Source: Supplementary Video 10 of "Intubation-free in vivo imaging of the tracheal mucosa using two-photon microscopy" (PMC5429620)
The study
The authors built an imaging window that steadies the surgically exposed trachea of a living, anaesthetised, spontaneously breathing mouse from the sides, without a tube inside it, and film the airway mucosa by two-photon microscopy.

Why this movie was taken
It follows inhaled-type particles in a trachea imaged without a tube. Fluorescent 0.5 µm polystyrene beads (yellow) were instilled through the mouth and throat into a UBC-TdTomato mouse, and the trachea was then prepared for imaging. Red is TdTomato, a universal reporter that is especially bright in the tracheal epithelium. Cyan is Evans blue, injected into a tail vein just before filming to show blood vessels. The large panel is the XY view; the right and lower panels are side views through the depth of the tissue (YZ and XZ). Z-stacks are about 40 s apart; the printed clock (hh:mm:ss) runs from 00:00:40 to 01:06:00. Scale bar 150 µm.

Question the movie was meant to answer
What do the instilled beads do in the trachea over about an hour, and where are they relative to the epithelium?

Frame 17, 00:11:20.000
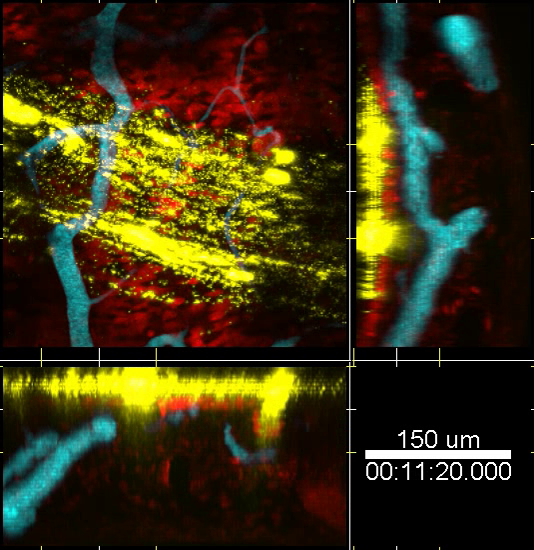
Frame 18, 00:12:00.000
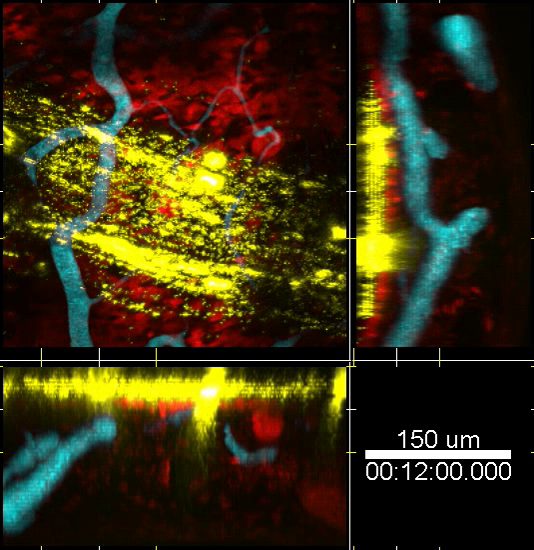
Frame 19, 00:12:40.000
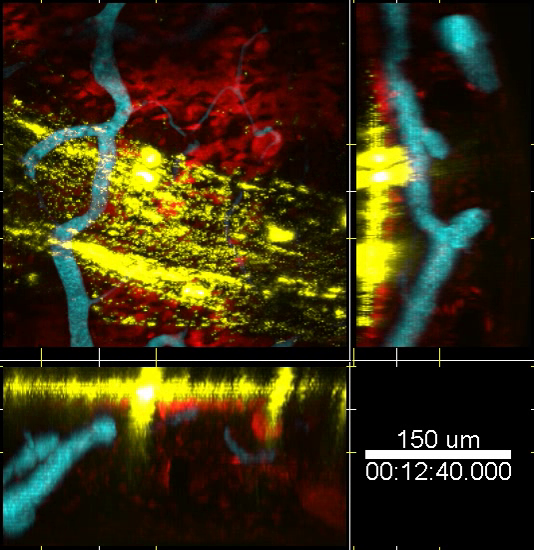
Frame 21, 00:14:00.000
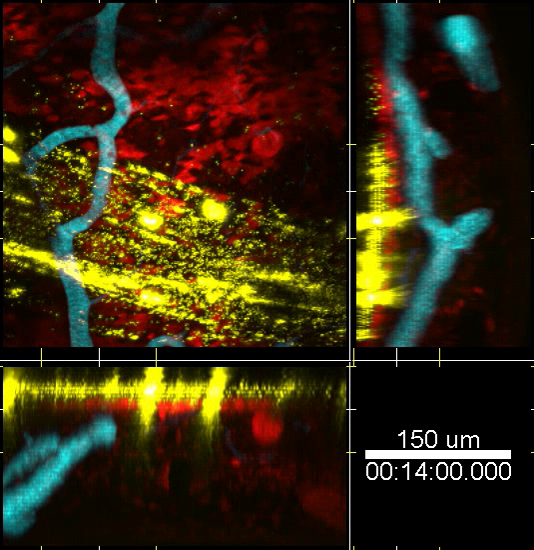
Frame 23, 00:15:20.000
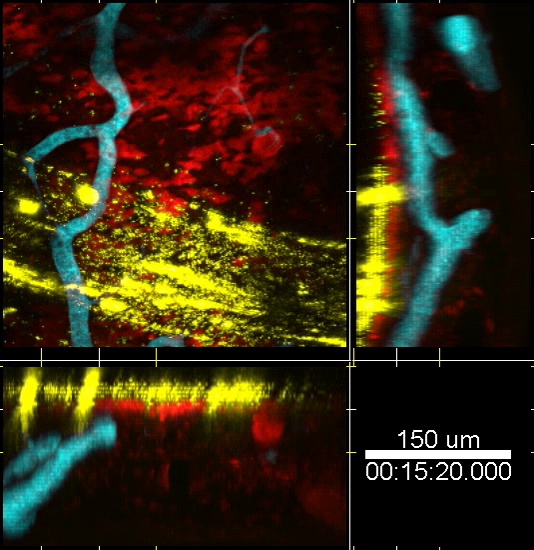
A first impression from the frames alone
Neighbouring strands keep different speeds and directions for minutes. Seen: clumps and nearby single beads move at about 1.4-1.9 µm/s beside a dense strand at about 0.5-0.6 µm/s on a diverging course. Notes show clump size does not set speed. The bead layer reaches the luminal limit of the stack and looks at least 20-30 µm thick, so strands may also differ in height above the cilia. Inference: layered shear, local mucus stiffness, anchoring or patchy cilia could each explain it. Height has not been separated from lateral position.

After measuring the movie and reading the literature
Neighbouring lanes of beads keep different speeds
In one film of one live mouse windpipe, beads on the lining moved for about five minutes in three side-by-side lanes at about 1.6, 0.5 and 0.1 micrometres per second, and the borders between lanes drifted sideways across the tissue.

Beads on the tracheal lining show how the layer carrying them moves. The first reader saw clumps at about 1.4-1.9 µm/s passing a dense strand at about 0.5 µm/s on a diverging course.

What could not be tested comes first. Mucus was not labelled, cilia were not filmed, and the projections do not allow true 3D tracking. All of it comes from one raft in one mouse, and 0 of 2 other flowing-bead movies show a comparable step.

The speed difference is real in this movie. Matching thin strips along the strands gives a fast sheet at about 1.4-1.9 µm/s, a strand at about 0.5, and a third lane of dispersed beads at about 0.1. The lanes are disjoint and ordered in 7 of 10 frame pairs; the exceptions are a gradual change in frames 14-15 and a stray strip in frame 23. The strand-to-slow drop spans 5-10 pixels in 4 of 4 pairs inspected; the fast-to-strand change is softer. A uniformly shifted frame gives one speed everywhere, 2 of 2. Clump columns lean the expected way in 12 of 12 cases, but the speeds they imply are lower than the matched ones in all 12, unless scanning fills only part of each 40 s. Sixty per cent of windows failed to match.

The different direction is mostly a by-product of the different speed: cross-strand drift is similar across lanes in frames 15-22, less so in frames 14 and 23-25.

Fixed patchy cilia fit poorly. Lane borders move with the beads, and 4 of 5 tissue points go from slow to fast as the sheet arrives, though a single pass confounds time and place. Layered shear is weakened, not excluded: the lanes lie within about one optical plane in height, but the slow lane is thinner and slightly closer to the cells, and depth-resolved speed worked well in only one frame. Cohesive bodies of mucus moving past one another fit best, as an inference; why some lag is open.

The paper reports rafts and their slow lateral movement, not lanes within a raft. Its 1.1 mm/min comes from other clips; the fast sheet here is about a tenth of that. The nearest work opened finds mobile and immobile rafts together in mouse trachea after euthanasia and slow mucus bundles beside faster beads in pig explants. What is left is a speed profile across one raft in a living mouse, not found in nine searches of limited reach. This is a new case of a known kind.

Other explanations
1. Fixed patches of weak cilia, about 10%. Against: 4 of 5 tissue points change from slow to fast and the borders move. For: one pass only, so time and place are confounded and cilia may have changed.

2. Layered shear by height, about 20% as main cause. For: the slow layer is thinner (about 11-14 against 15-20 px) and its centroid slightly lower (9-13 px from the epithelial peak, against 10-13 for the strand and 12-15 for the fast sheet). Against: the difference is about one optical plane. The direct test, speed by depth with clumps masked, worked well only in frame 20 of frames 18-25, with one discordant band there. Height reference from later frames. Not excluded.

3. Tethering to the wall or upstream: a possible cause of the slow lanes, untested. Sideways drift of the slow lane argues against firm local anchoring, not against upstream tethering.

4. Artefact (aliasing, saturation, scan timing, tissue drift), about 5%. Against: uniform-shift null 2 of 2, leaning columns 12 of 12, static vessels. For: the null does not model changing texture, and lean was not measured for slow lanes.

5. Clump size sets speed: not tested by sorting clumps. Clumps and bead texture in the fast sheet give similar vectors, which argues against it.

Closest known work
NEAREST, PMC6170422 (passages opened): mouse trachea imaged after euthanasia. Beads gather into rafts and streams, mobile and immobile groups coexist, and speed does not depend on raft size. Left as new: a cross-raft speed profile, with lanes inside one raft, in a living mouse.

PMC5596833 (passages opened): newborn pig explants. Mucus bundles about 0.3 mm/min against about 1 mm/min for beads, uneven speed along bundles; MUC5AC anchoring proposed. Same: slow strands beside faster beads. Differs: ex vivo pig gland bundles, and there the beads did not mark the slow bundles.

PMC8620232 (passages opened): pig bead-collecting assemblies, fast and slow ones in one recording. Differs: no boundary profile in the passages read.

PMC9060506 (passage opened): microdisk motion heterogeneous within a pig; sparse tracers.

PMC13345036 (passages opened): particles aggregate into strand-like shapes; pig explant.

PMC10661087 (abstract only): strand reorientation in large animals.

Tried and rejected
- Speed by depth: with clumps masked it worked well only in frame 20; unmasked it is dominated by saturated clump columns.
- Stuck-bead height against epithelium: scattered, not used.
- First full matching run returned nothing; redone with coarser sampling.
- Frames 6-13: too few matches for a lane profile.
- Videos 12-13: whole-pixel shifts and wide windows hide small or narrow differences.
- Not run: sorting clumps by size, column lean in the strand and slow lanes, bead motion in Video 11.

